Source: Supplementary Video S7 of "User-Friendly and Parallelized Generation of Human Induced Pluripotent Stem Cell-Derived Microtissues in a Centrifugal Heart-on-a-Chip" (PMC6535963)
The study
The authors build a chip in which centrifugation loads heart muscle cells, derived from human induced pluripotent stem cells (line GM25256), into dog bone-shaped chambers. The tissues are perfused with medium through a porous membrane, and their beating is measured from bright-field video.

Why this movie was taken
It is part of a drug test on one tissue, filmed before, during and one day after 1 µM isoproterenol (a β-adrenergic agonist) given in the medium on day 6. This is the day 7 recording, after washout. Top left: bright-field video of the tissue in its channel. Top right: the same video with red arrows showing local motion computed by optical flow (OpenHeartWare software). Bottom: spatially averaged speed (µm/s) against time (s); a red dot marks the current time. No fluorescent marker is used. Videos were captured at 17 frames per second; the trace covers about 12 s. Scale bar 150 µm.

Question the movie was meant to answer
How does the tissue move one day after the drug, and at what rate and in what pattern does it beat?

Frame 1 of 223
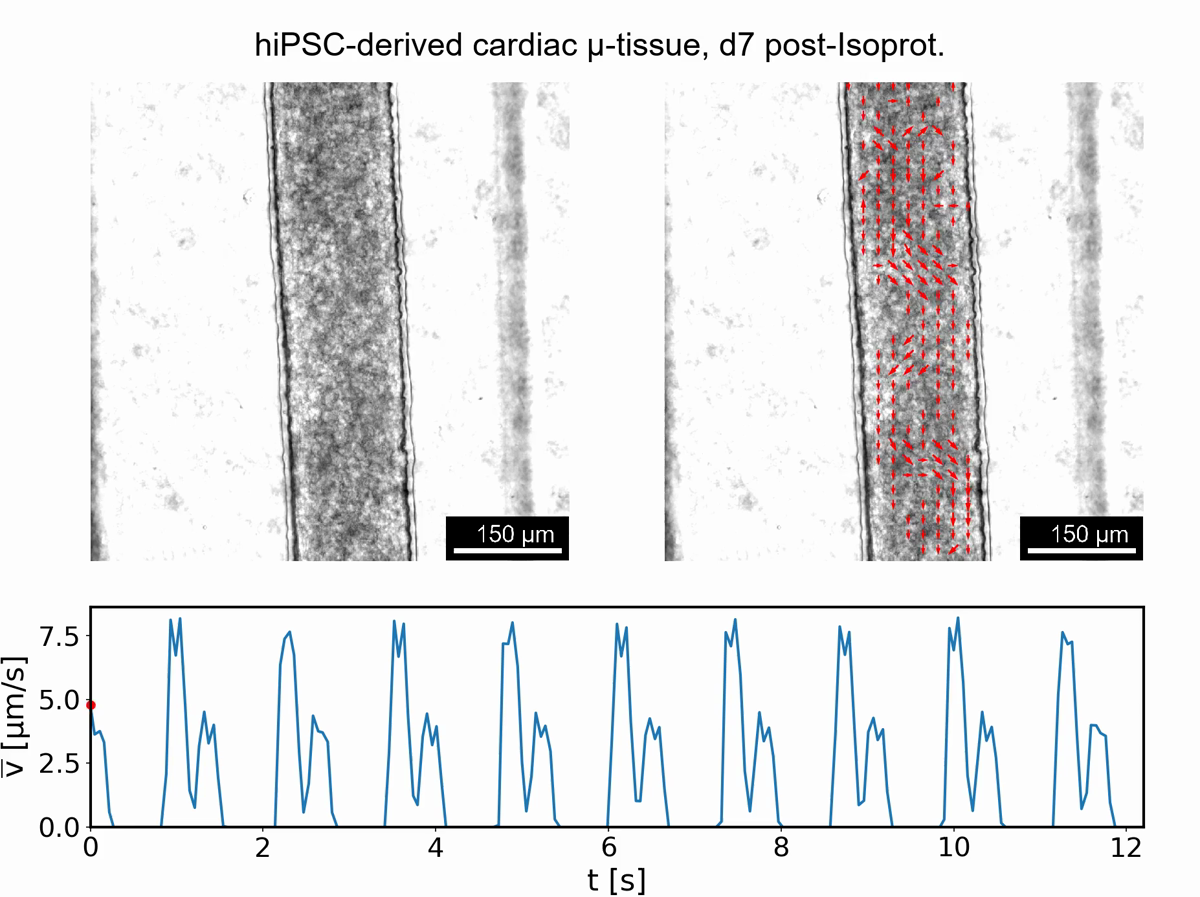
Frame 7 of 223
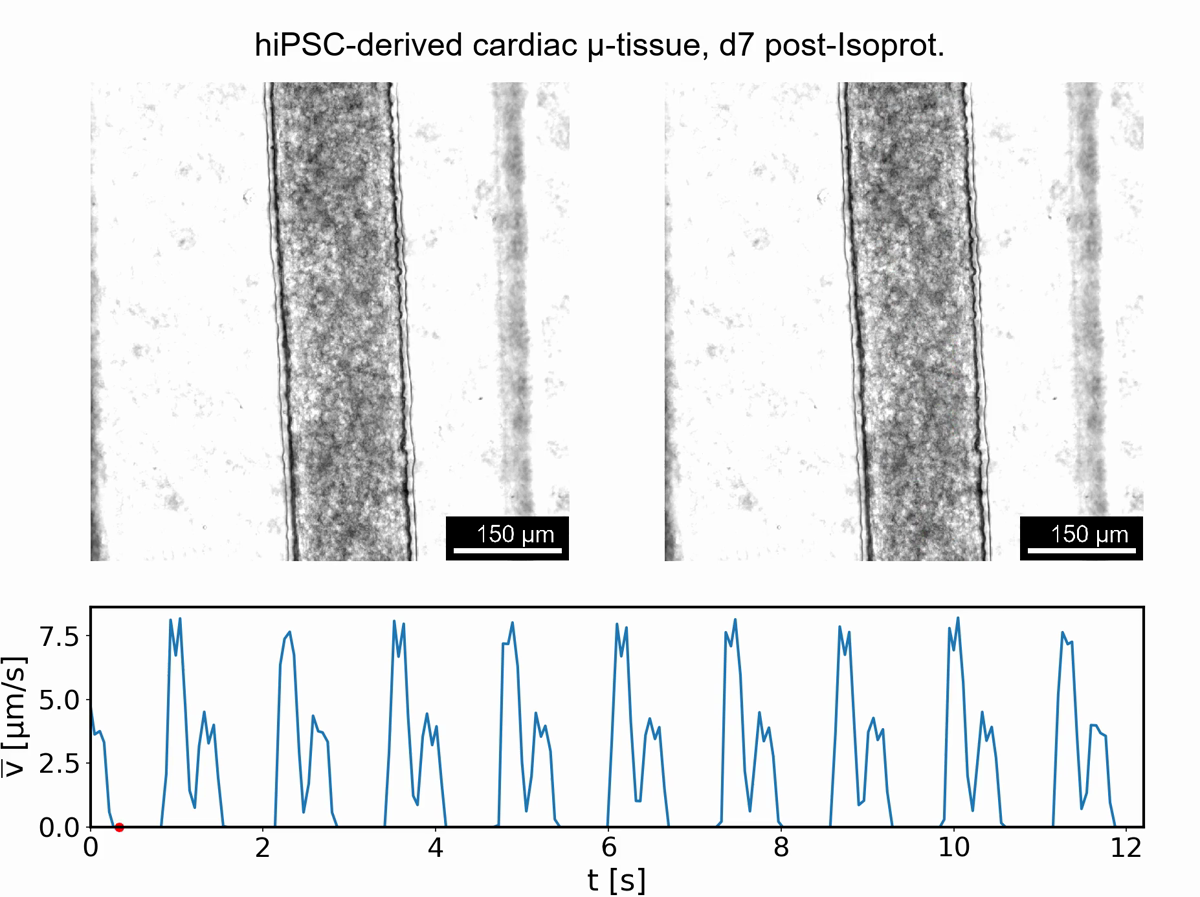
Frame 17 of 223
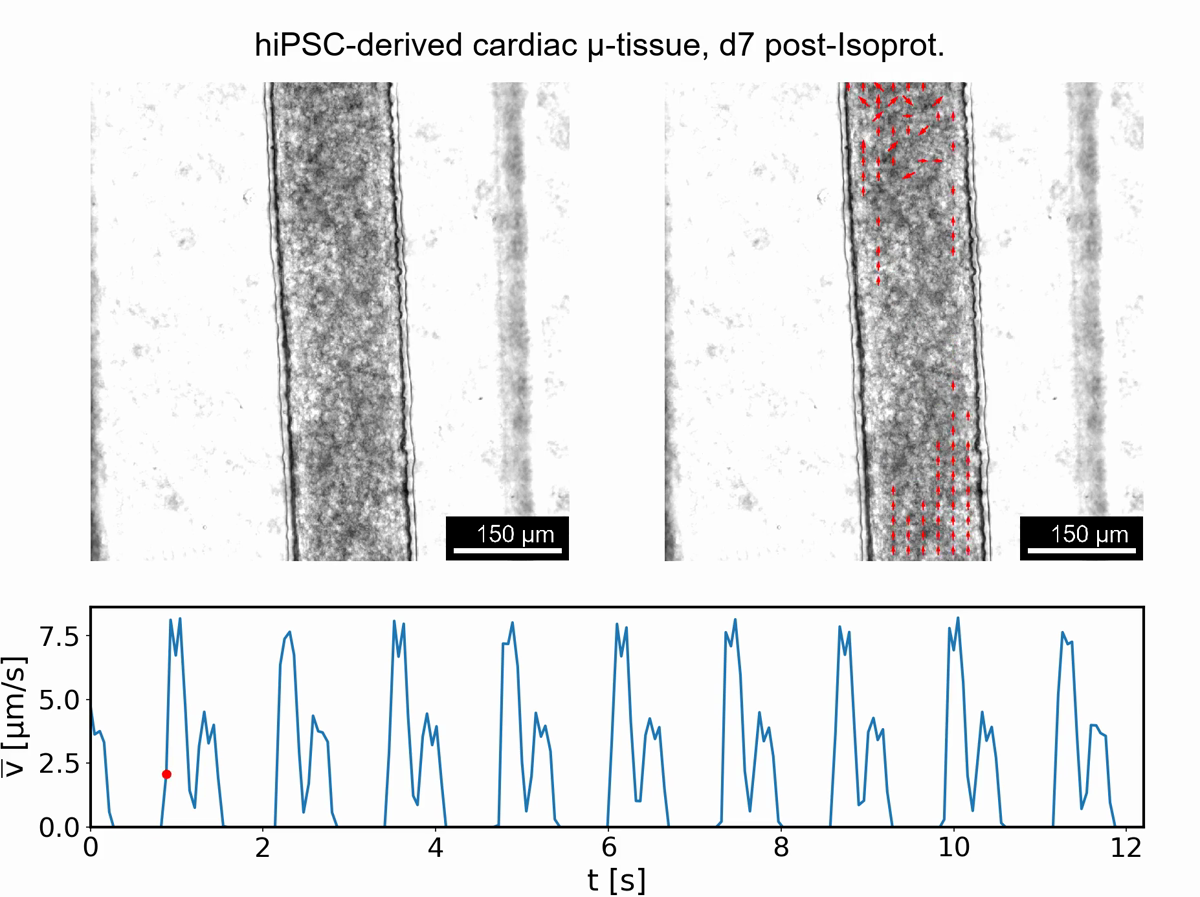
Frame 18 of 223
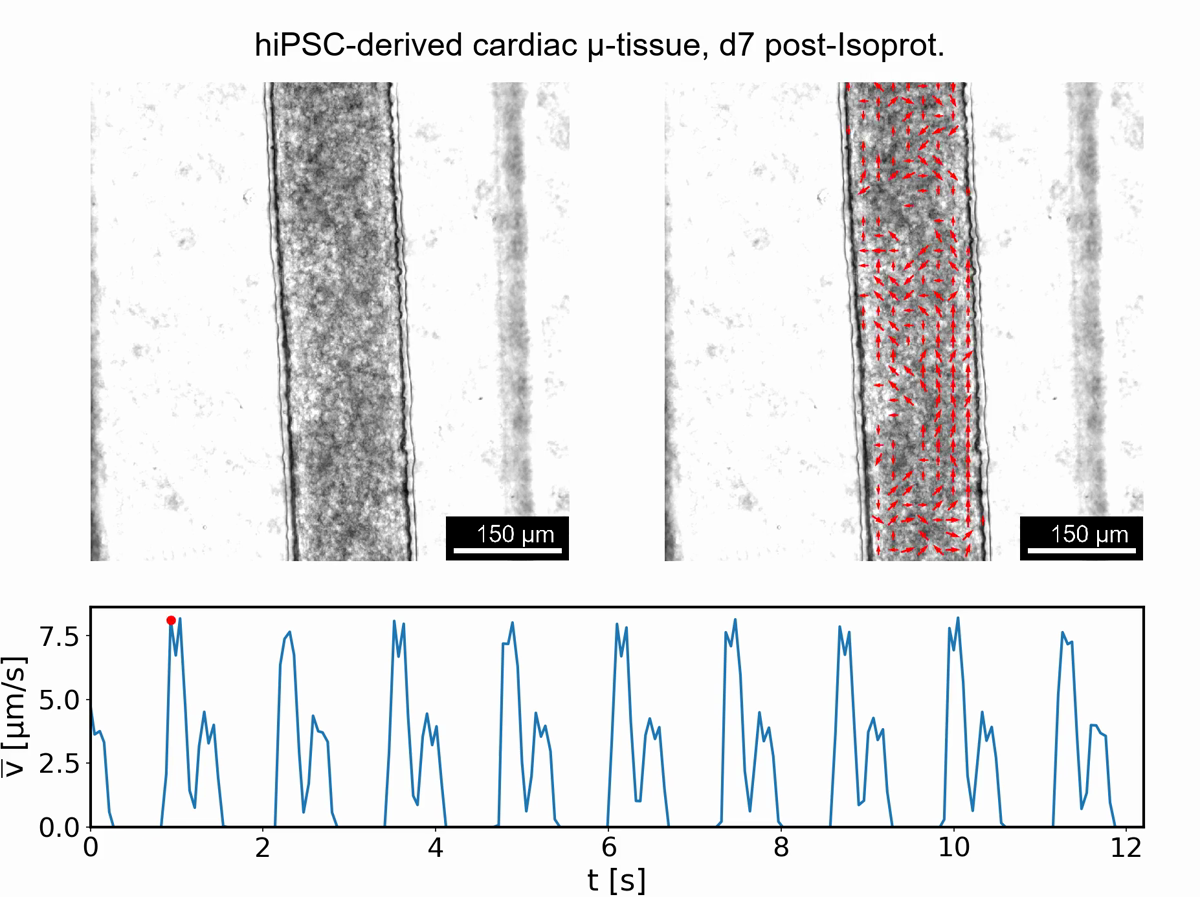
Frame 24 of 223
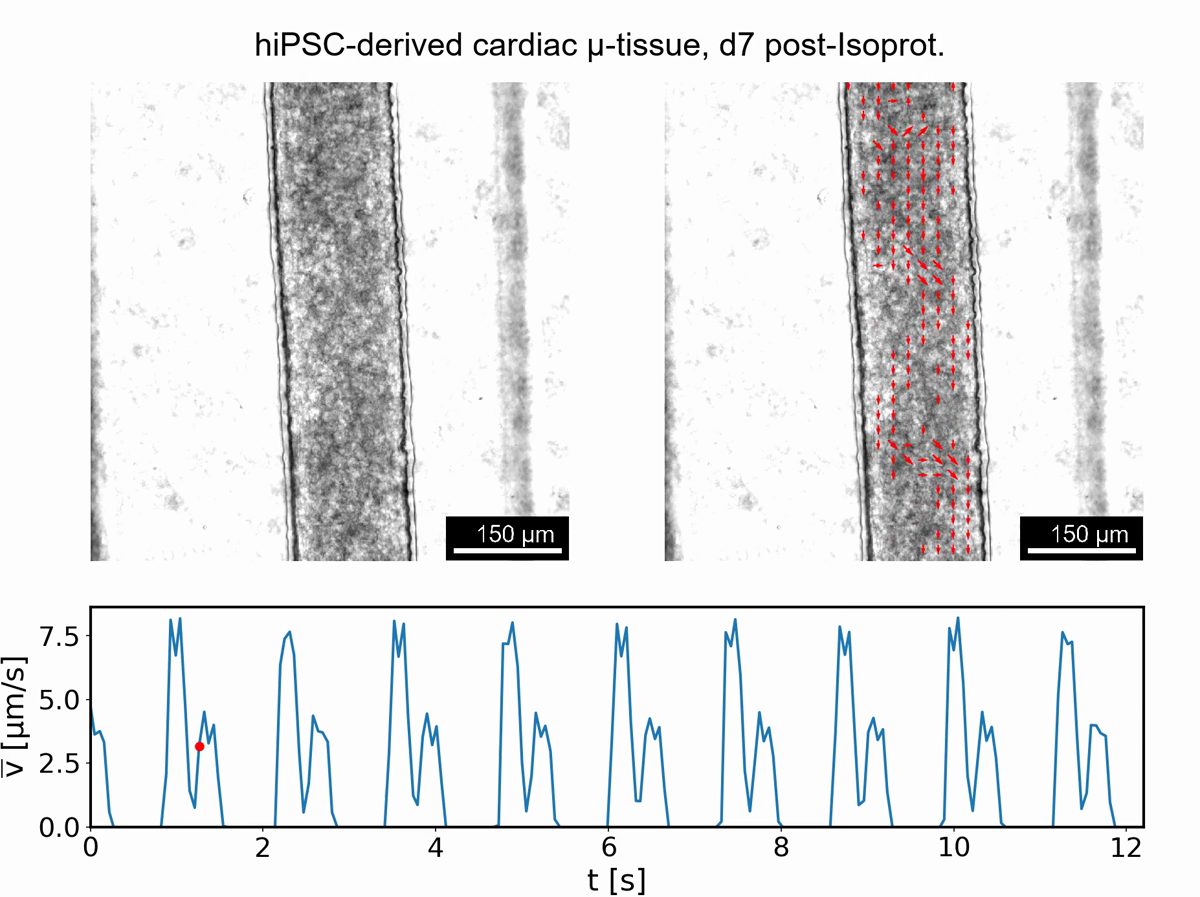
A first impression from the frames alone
The axial motion reverses inside both contraction and relaxation, which suggests a timing offset along the tissue. Seen: in the fast phase many cells move toward the upper end and then slip partly back. In the slow phase they shift toward the lower end (frames 1, 24, 25, 95) and then return toward the upper end (frame 214). The two-peaked speed within phases recurs from beat to beat. Inference: if all parts of an elastic strand shared one force time course and differed only in stiffness, cells should go out and back along one path, without a sign change inside each phase. The observed order fits a part near or beyond the upper end pulling first and releasing first. This timing offset would be roughly 0.1 s, longer than conduction across this segment should take (established for faster-conducting cell sheets). It could come from slow conduction across the whole dog bone, from different calcium or cross-bridge kinetics, or from viscoelastic differences.

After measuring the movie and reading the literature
Heart-muscle strand swings both ways every beat
In all nine beats of this recording, a strand of lab-grown human heart muscle is first pulled toward one end, slides back, later overshoots toward the other end and then returns; why it does so was not tested.

What caused the motion could not be tested: there is no calcium or voltage signal, no pacing, and neither end of the tissue is in view. What was seen is firm. A strand of human stem-cell-derived heart muscle in a narrow channel does not go out and back along one path. Sub-pixel tracking of the unmarked panel (validated) shows the visible segment pulled 0.55 µm toward the upper end, sliding back to about 0.2 µm, passing through rest to 0.30 µm toward the lower end, then returning. This occurs in 9 of 9 beats against a still background. One correction: at frame 214 only the upper third is returning.

The full pattern also appears in 9 of 9 beats of the same tissue before the drug, so it is not a drug after-effect. It is not general. During isoproterenol the upper rows reverse in 16 of 23 beats, the lower rows in none; a day-28 tissue reverses at onset in 6 of 6 beats but relaxes one way. The full double reversal is thus counted in one tissue on two days.

The reader inferred a timing offset along the tissue. In favour, one scaled time course does not fit (first component 71-73%); neighbouring segments shorten and stretch at different times; the drift follows the rate of shortening; and in the pre-drug movie the top rows move 22-33 ms before the middle and come to rest first. Against, onset in V7 is nearly simultaneous without clean order, and the lowest pre-drug rows also lead the middle. In toy chains, timing differences produced swings as large as observed in 20 of 60 runs and drag alone in 0 of 80, but only 6 of 60 timing chains also matched the number of independent motions, and an earlier drag run reached a large swing. The offset is therefore the likeliest explanation, about 55%, not a demonstrated one. Published conduction of 0.16-0.23 m/s would cross the 1 mm shaft in about 5-6 ms, so uneven contraction kinetics are likelier than slow conduction.

The paper plots unsigned speed and describes coordinated uniaxial motion (Figs 3, 5, 6, 7); the passages read do not mention the reversal. The nearest work opened, PMC7511828, already shows that regional timing sets motion direction in monolayers. What remains new is a measured to-and-fro swing in one confined strand. Pacing each end in turn should invert it if activation order is the cause.

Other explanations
1. One shared force time course filtered by wall or membrane drag and uneven viscosity, about 30%. For: this also gives swings following ds/dt; V3 reverses only in its fast phase; one drag chain reached 0.69 in the first run. Against: 0 of 80 drag chains and 1 of 20 uneven-viscosity chains reached 0.5 in the second run. Parameters are arbitrary, so this is weak and does not exclude it.
2. Mixture, or a cause outside the view such as knob motion or nonlinear passive stiffness, about 10%: not tested. No toy model matched the data in most runs.
3. Coarse arrows, stage movement, rolling shutter or focus, under 5% for the reversal itself: it survives independent tracking against a still background. The few-ms onset order and local strains are less secure, since camera type and out-of-plane motion are unknown.
4. Isoproterenol after-effect, very unlikely: already present, and larger, before the drug in V5.
Relaxation-duration differences alone were run once (median ratio 0.10, range 0-0.77); they do not explain the onset swing.

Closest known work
Nearest: PMC7511828 (opened, keyword passages): hiPSC-cardiomyocyte monolayers at 150 Hz with electrodes. Contraction onset did not follow the order of excitation, relaxation spread from centre to edge, and motion directions changed with pacing site. Same: regional timing sets motion direction. Left as new: a confined strand whose whole visible segment swings to and fro along its axis, measured in 18 of 18 beats of one tissue (V5 and V7).
PMC8828044 (opened, passages): human engineered heart tissue paced from one end, calcium wave about 0.16 m/s, both posts moving synchronously at 100 fps. Differs: no tracking inside the strip; it also shows a wave need not give visible end-to-end dyssynchrony.
PMC10965069 (opened, passages) and PMC13492994 (opened, passages): full-field tracking of hiPSC microbundles; the first reports subdomain strains that do not peak together. Differs: no whole-segment to-and-fro in the passages read.
PMC6895104 (opened, passages): propagation and synchrony maps of beating cardiomyocytes.
PMC10716988 (abstract in search only): ventricular activation delay gives early shortening then rebound stretch.

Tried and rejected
Red arrows as evidence: set aside for the unmarked panel. First Lucas-Kanade version had a sign error, exposed by the synthetic shift, fixed. Stage drift: rejected. A travelling onset wave in V7: not supported. Stroboscopic averaging of V6: failed, period almost exactly 9 frames; beat counts used instead and they narrowed the claim. V1 whole dog bones: under about 0.6 µm at about 6 µm per pixel, no usable sequence. Split speed peaks as a marker of reversal: dropped, because V3 reverses at onset in 6 of 6 beats yet its published day-28 peaks are not split. Toy chains: first run left drag open; the second favours timing differences but none reproduces the data in most runs.

